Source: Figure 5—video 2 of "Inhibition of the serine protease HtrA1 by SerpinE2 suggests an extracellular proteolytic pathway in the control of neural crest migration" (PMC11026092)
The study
The authors raise or lower SerpinE2 and HtrA1 in Xenopus laevis embryos by injecting mRNA or antisense morpholinos, and examine neural crest cells in the embryo and in culture.

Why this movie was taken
It shows the knockdown condition of a culture test on isolated cranial neural crest; a companion movie (video 1) shows cells with a standard control morpholino. Embryos received 40 ng of SerpinE2 morpholinos in the animal pole at the four-cell stage. The cranial neural crest was cut out at stage 16/17, plated on a fibronectin-coated glass-bottom dish, and filmed 7 h later on a Zeiss inverted microscope. Single greyscale panel; no fluorescent marker is mentioned for this movie. Filming lasted 10 min; the frame interval is not stated, and the file holds only about 7 distinct images. No clock is visible in the frames supplied. Scale bar 10 µm, according to the caption.

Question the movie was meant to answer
What do neural crest cells with reduced SerpinE2 look like, and how do they behave, on fibronectin?

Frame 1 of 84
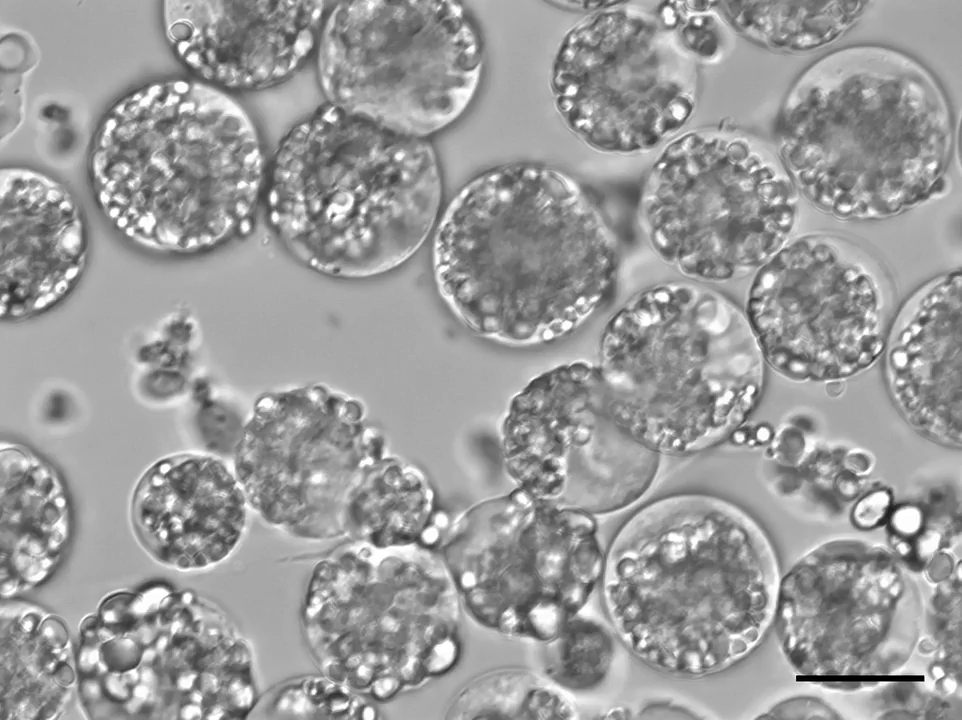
These are cranial neural crest cells from a Xenopus embryo, still packed with the maternal yolk platelets and lipid droplets that feed them and give the granular contrast here. On fibronectin, such cells normally bind through integrins and co-receptors such as syndecan-4, flatten, push out actin-driven lamellipodia and filopodia, and crawl out of the explant. SerpinE2 is a secreted inhibitor of HtrA1, a protease known from other work to degrade fibronectin (PMC4076180). Lowering SerpinE2 should therefore leave HtrA1 less restrained, and the test is whether the cells can still attach and spread.

Seven hours after plating, they have not spread. Most cells are near-spherical and separate or only touching, with smooth outlines and no broad lamellipodia, as expected when cortical tension outweighs adhesion. In the companion control movie, crest cells at the same age are flat and joined, with filopodia at their edges. Several cells here have a clear, yolk-free crescent beneath the membrane, and one carries a large clear dome beside its crowded yolk. These may be blebs or hyaline caps, where cytoplasm enters but platelets do not, though one still frame cannot show whether they move. Free granules between cells probably come from broken cells, so poor health or dissociation could contribute to the rounding. The control links the rounding to the morpholino; only restoring SerpinE2 could tie it to SerpinE2 loss itself.

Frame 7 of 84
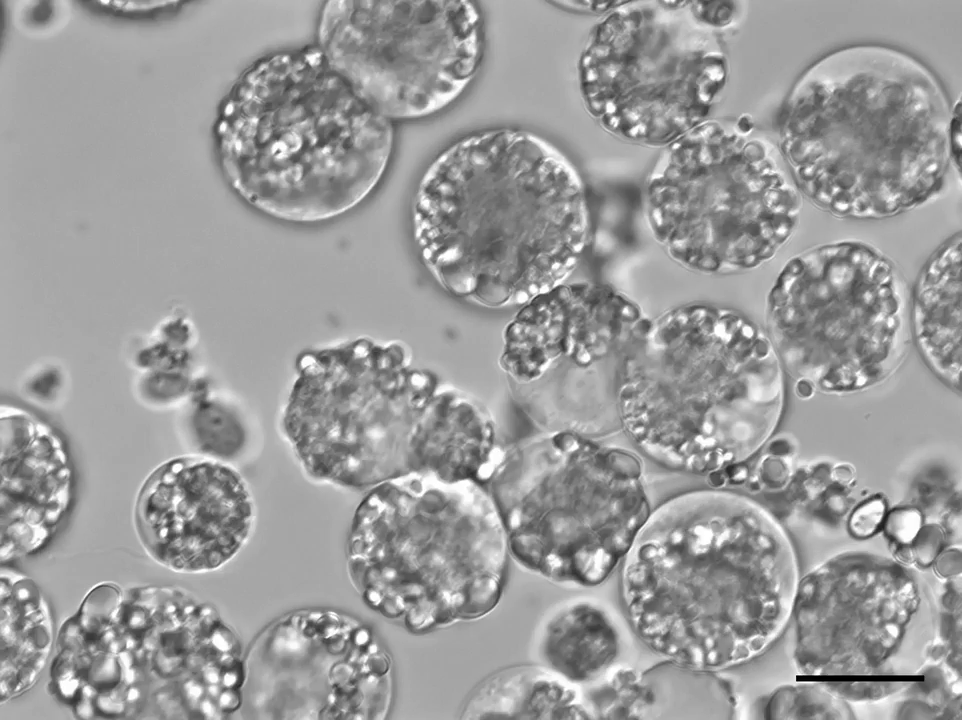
The cells are barely anchored to the dish, yet some are firmly anchored to each other. Over this interval many shift 3–6 µm while staying spherical, and others leave the field altogether, clearing the area beside the upper pair; the debris and the small cell beside it stay within half a micrometre. This is real displacement rather than stage drift, but no lamellipodium pulls on the fibronectin, so it is not mesenchymal crawling. The cells are probably carried or rolled by fluid.

Two doublets turn as solid bodies. The upper pair swings by about 25°, and each partner's yolk turns by nearly the same angle. The large-domed cell and the yolk-rich cell beside it swing together by about 48°, and each again turns about as far. Partners that merely touched could slip or counter-rotate, so these contacts probably hold mechanically, perhaps through cadherins.

The joint turn also explains why the clear dome now faces a new way: yolk and dome went round with the partner. It need not be a bleb travelling round the cell, as in the "circus movements" described in dissociated amphibian embryonic cells. Weak matrix adhesion fits unrestrained HtrA1, but damaged cells could look similar.

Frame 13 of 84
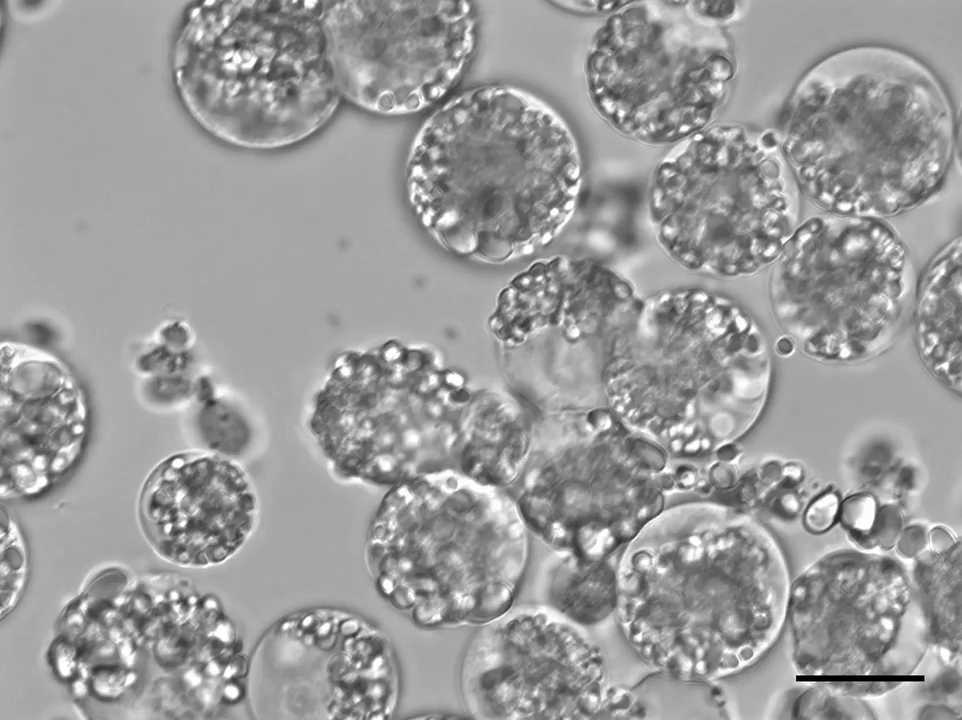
The cells are still unable to grip the fibronectin, but they hold on to one another, and the loose central group has packed more tightly. Its members shift toward each other by one to three micrometres, and a small round cell that lay apart moves about 4 µm and is now tucked against the group. Broad, flattened contacts separate some neighbours, which suggests that cell-cell adhesion, perhaps cadherin-based, outlasts matrix adhesion. Passive crowding could look similar.

Several separate cells, including those at the left edge, move the same way while the debris and some cells stay put. A gentle flow carrying unanchored cells would explain this. The upper pair swings by a further 30–40°, and both partners' yolk turns by 24–30° with it while their spacing stays fixed. They again rotate almost as one body, which fits a contact that resists slipping. No lamellipodium appears.

The cell with the large clear dome keeps its orientation, as expected if its earlier turn was a rotation with its partner and not a circling bleb. A faint round body inside the dome, possibly the nucleus, suggests that this may be yolk-free cytoplasm in a cell with displaced yolk.

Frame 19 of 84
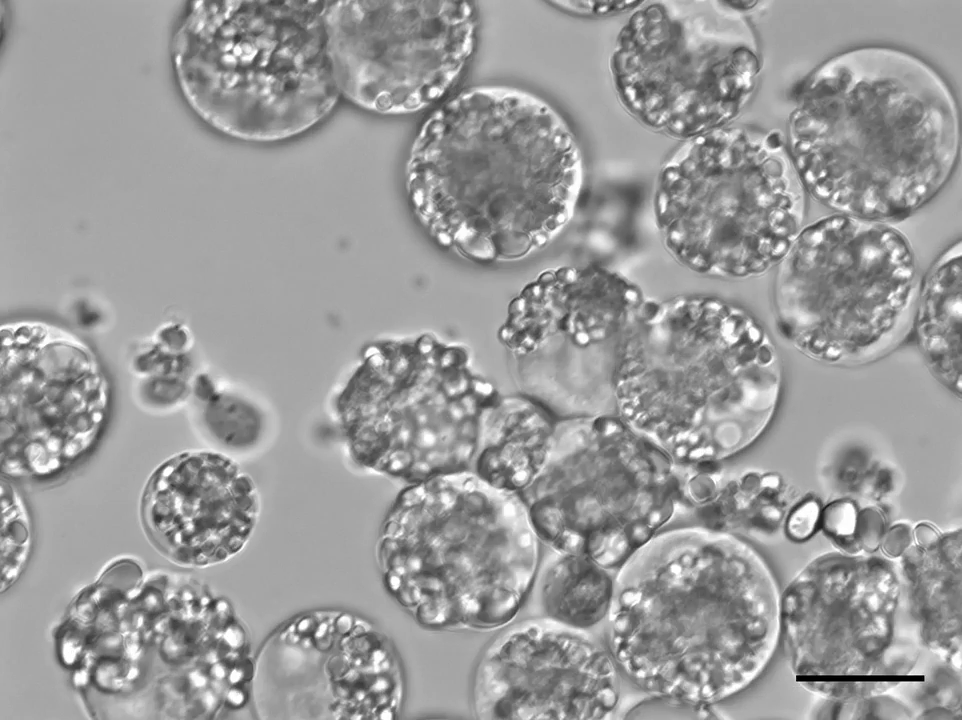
The central cells are still drawing together without spreading on the fibronectin. The knobbly cell and its small neighbour move one to two micrometres inward from one side. On the opposite side, loose granules and a large smooth cell shift back the other way, although that cell also slides away from the string of granules. The single flow suggested earlier does not fit these opposing movements. Adhesion or cortical tension at cell contacts may be pulling neighbours together, but local eddies or rolling remain possible.

Two other cells turn almost on the spot. A large cell with a broad clear cap rotates by about 24° while moving only about half a micrometre, and the small isolated cell turns about 18° the opposite way within 0.2 µm. Yolk and clear zone turn together, so each whole cell spins and no bleb circles it, which fits cells without firm matrix contacts. The oval body beside the small cell starts to swing in the same direction, as a local eddy would drive it.

Where cells press together, some become angular: the wedged cell in the middle of the group has flatter sides, so its cortex still yields to contact. Near the top edge, one cell shows a larger clear cap cupped by yolk. It has moved about two micrometres, so rolling could have exposed the cap, and bleb growth is not established.

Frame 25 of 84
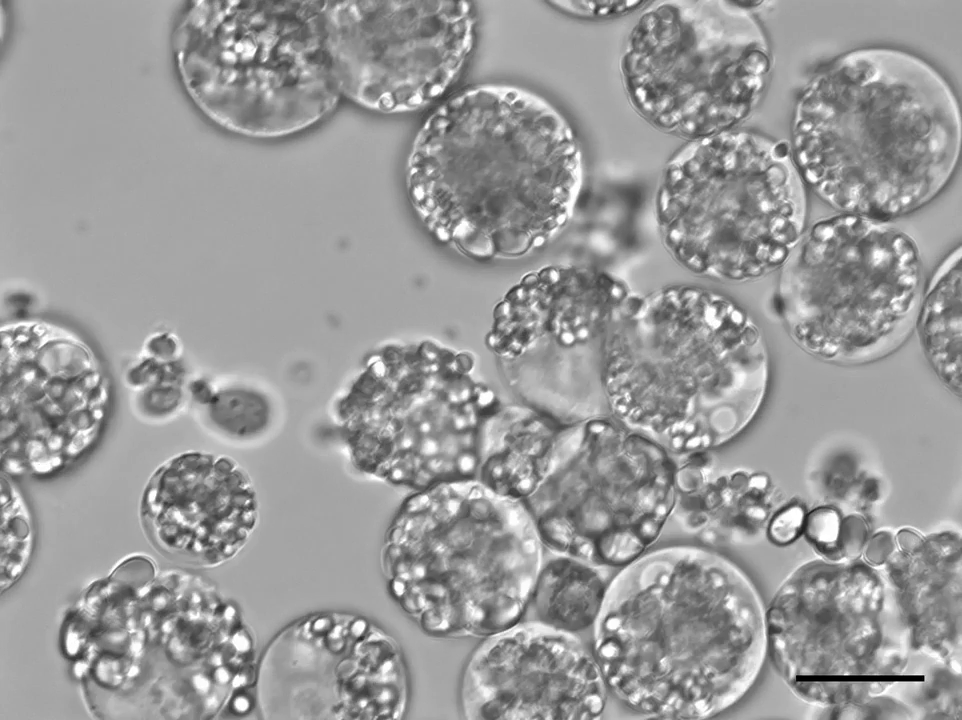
The cells still cannot grip the fibronectin, but their contacts carry some neighbours along together. The large-domed cell and the yolk-rich cell beside it shift about a micrometre sideways as a pair, keeping contact and the dome's orientation, so the contact probably holds mechanically. The knobbly cell and the wedged cell beside them barely move.

The group is not simply tightening, as I suggested earlier: the large smooth cell below slips about two micrometres outward and sideways, opening a wider gap beside the wedged cell. Granules and nearby cells drift sideways with it, while cells above shift slightly the opposite way. That pattern suits loosely held cells in local fluid movement better than active contraction alone.

The small isolated cell turns in place again, now by about 36° with no real travel, and the oval body beside it swings the same way by about 24°. The large cell with the broad clear cap turns a further 18° the opposite way. Cells that spin where they lie have no lasting grip on the dish.

The smooth cell's yolk-free crescent now shows a clear round vesicle. Rolling or a focus change could expose it, so it need not be a new bleb. No lamellipodium forms.

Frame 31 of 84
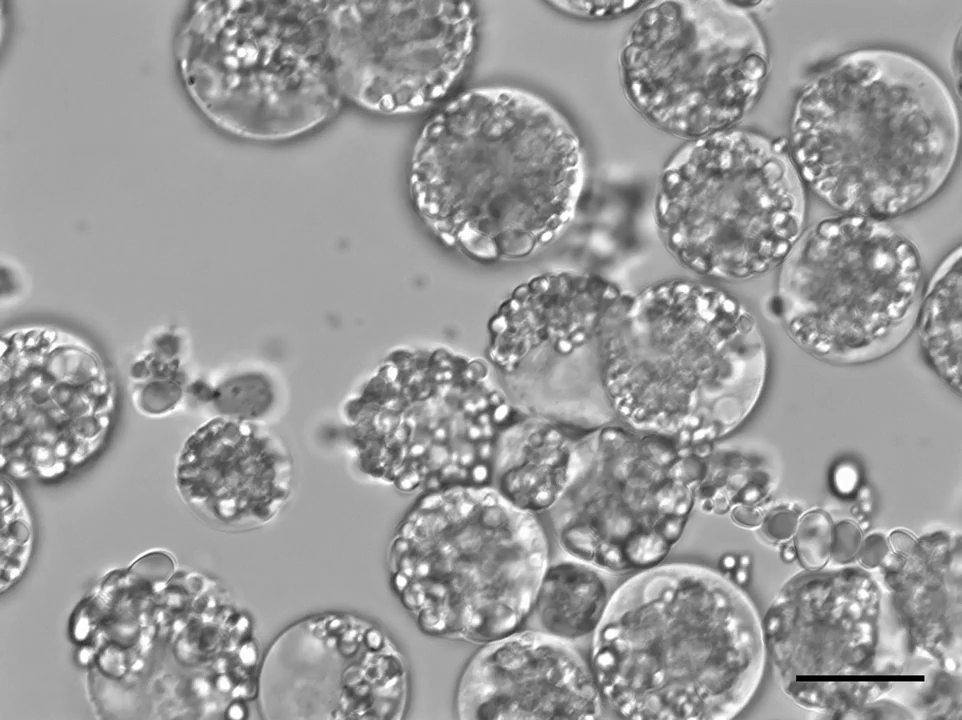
The cells still have no hold on the fibronectin, and the clearest case is the small isolated cell beside the free granules. After turning in place it now travels about 4 µm, diagonally, until it touches the oval body, far more than its larger neighbours, yet stays round. Its yolk pattern is no longer recognisable and its clear rim has swung to the flank and underside of its path, so it probably rolled as it moved. A crawling cell would hold its lamellipodium toward the front, and none is seen. Fluid moves a small, unattached cell most easily. The oval body keeps swinging the same way, as a local eddy would push it.

In the central group, the knobbly cell, its small neighbour and the wedged cell all shift one to two micrometres the same way, pressing toward the granules, while the large-domed cell barely moves. Their contacts probably transmit the push, though they can also slide past one another. The gap to the smooth cell below stays open, so the group is not simply compacting. The granules rearrange too, pointing to fluid movement.

The smooth cell's round vesicle persists in its crescent, which fits a stable inclusion better than a bleb cycling out and in.

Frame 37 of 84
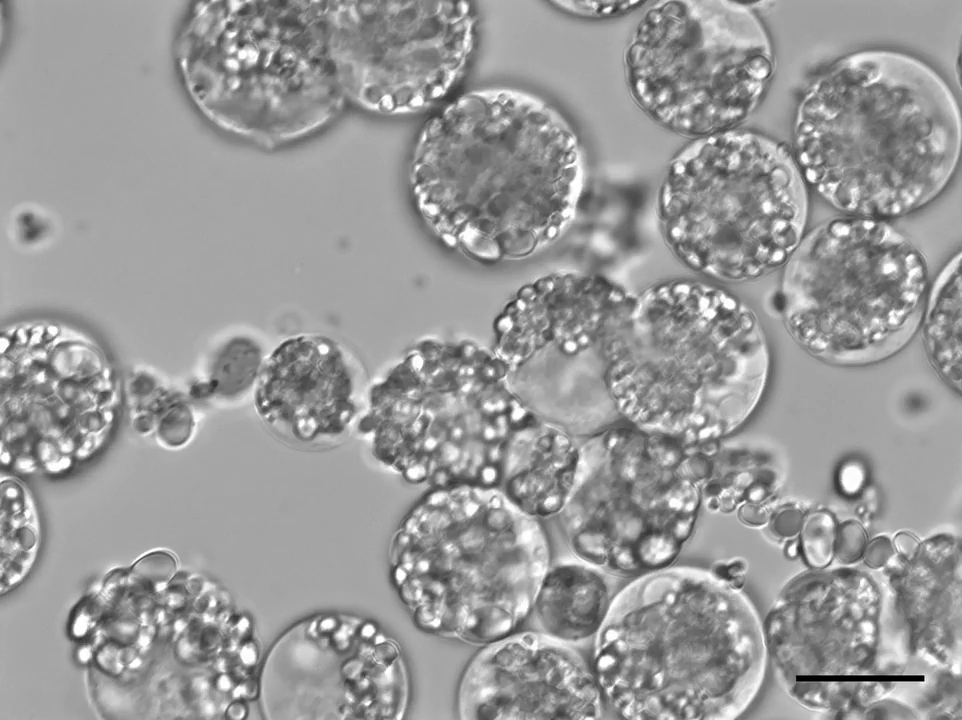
The cells remain unattached to the fibronectin, and the small isolated cell again shows it best. It covers roughly 9 µm diagonally, its largest move yet, and ends beside the knobbly cell, still round. Its recognisable yolk platelets and clear rim now keep nearly the same orientation, so this time it was probably carried or slid and did not roll. The oval body it touches turns upright while the attached granules swing the same way by about 48°, so the cluster, still at first and then slowly turning, has come loose as a unit. Cell and oval body stay in contact, but the touching point moves round the cell's surface. Fluid movement, perhaps with a sticky but slipping contact, explains this better than crawling; no lamellipodium forms.

The knobbly cell shifts about 1.5 µm away from the newcomer, while most other cells barely move. The two now nearly touch, perhaps at a granule on the knobbly cell's surface, so new adhesion between them is not established.

One cell of the upper pair now has a small point on its smooth edge. This may be a local membrane tether or protrusion, but it does not spread the cell.

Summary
Cranial neural crest cells normally leave an explant by binding fibronectin through integrins and syndecan-4, flattening and crawling on actin-driven lamellipodia. SerpinE2 inhibits the secreted protease HtrA1, so its knockdown should leave HtrA1 more active and may weaken matrix adhesion. Loss of syndecan-4 or cadherin-11 also leaves Xenopus crest cells unspread and blebbing on fibronectin (PMC4786774), and loss of dermatan sulfate makes them spherical and detached from one another (PMC4920151).

Seven hours after plating, the cells were mostly round, filled with yolk and unspread (frame 1), and they stayed so through frame 37. The largest group shifts came between frames 1 and 13, when many cells changed place, the loose central group packed together and two doublets turned almost as solid bodies. Afterwards most moved only a micrometre or two, often in different directions. The small isolated cell spun in place from frame 13 to 25, moved about 4 µm by frame 31, probably rolling, and slid roughly 9 µm more by frame 37. Fluid movement, rolling and pushes through contacts explain this better than crawling. The file holds seven images played twice: the apparent jump back at frame 43 is a replay, and frames 43–84 add nothing. Recording lasted 10 min; if the images were evenly spaced they lie about one and a half minutes apart.

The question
On fibronectin, these SerpinE2-depleted cells are rounded, with clear caps or yolk-knobbed surfaces, and they neither spread nor crawl recognisably. Frames 1, 13 and 37 show this best; frames 31 and 37 show a round cell moving without a lamellipodium. In the control movie, crest cells are flat and joined, bear filopodia, and most tracked cells advance together by about 3.5–4 µm over its 20 min recording, half a micrometre or less per image. The knockdown cells move farther per image, but passively. Rounded, unattached cells also drift through the control field, so rounding itself is not unique to the knockdown; the absence of any spread cell here is the difference. The movie answers the question partly. Few images cannot resolve bleb cycles or separate weak movement from drift. It neither measures adhesion nor shows HtrA1 activity, and without a SerpinE2 rescue, poor health or toxicity remain alternatives, especially with free granules present.

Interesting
1. Yolk stays to one side in several unspread cells, including the large-domed cell and a smaller one beside the coarsely granular cell (frames 7–37). They may retain internal polarity, or have displaced yolk through damage. The asymmetry is clear, its cause uncertain. Labelling F-actin, nucleus and membrane, with a viability dye, would help.

2. A thin-walled, clear blister about 3–4 µm wide on the coarsely granular cell is visible in frames 7–37. Blebs in other cells usually retract within a minute or two, so persistence could mean weak cortical recovery or dying. Moderately sure it is one structure; faster imaging with myosin and annexin V reporters would test this.

3. Some neighbours turn as one body without spreading: the large-domed cell and its partner by about 48° (frames 1–7), and the upper pair by about 60° in two steps (frames 1–13), with spacing unchanged. Other cells spin alone beside their neighbours (frames 13–25). Some cell-cell contacts therefore probably resist slipping when matrix adhesion does not hold, unlike the mutual detachment after dermatan sulfate loss. I am fairly sure of the joint rotation, not of the molecules. Cadherin imaging, gentle flow and calcium removal, compared with controls, would test this.

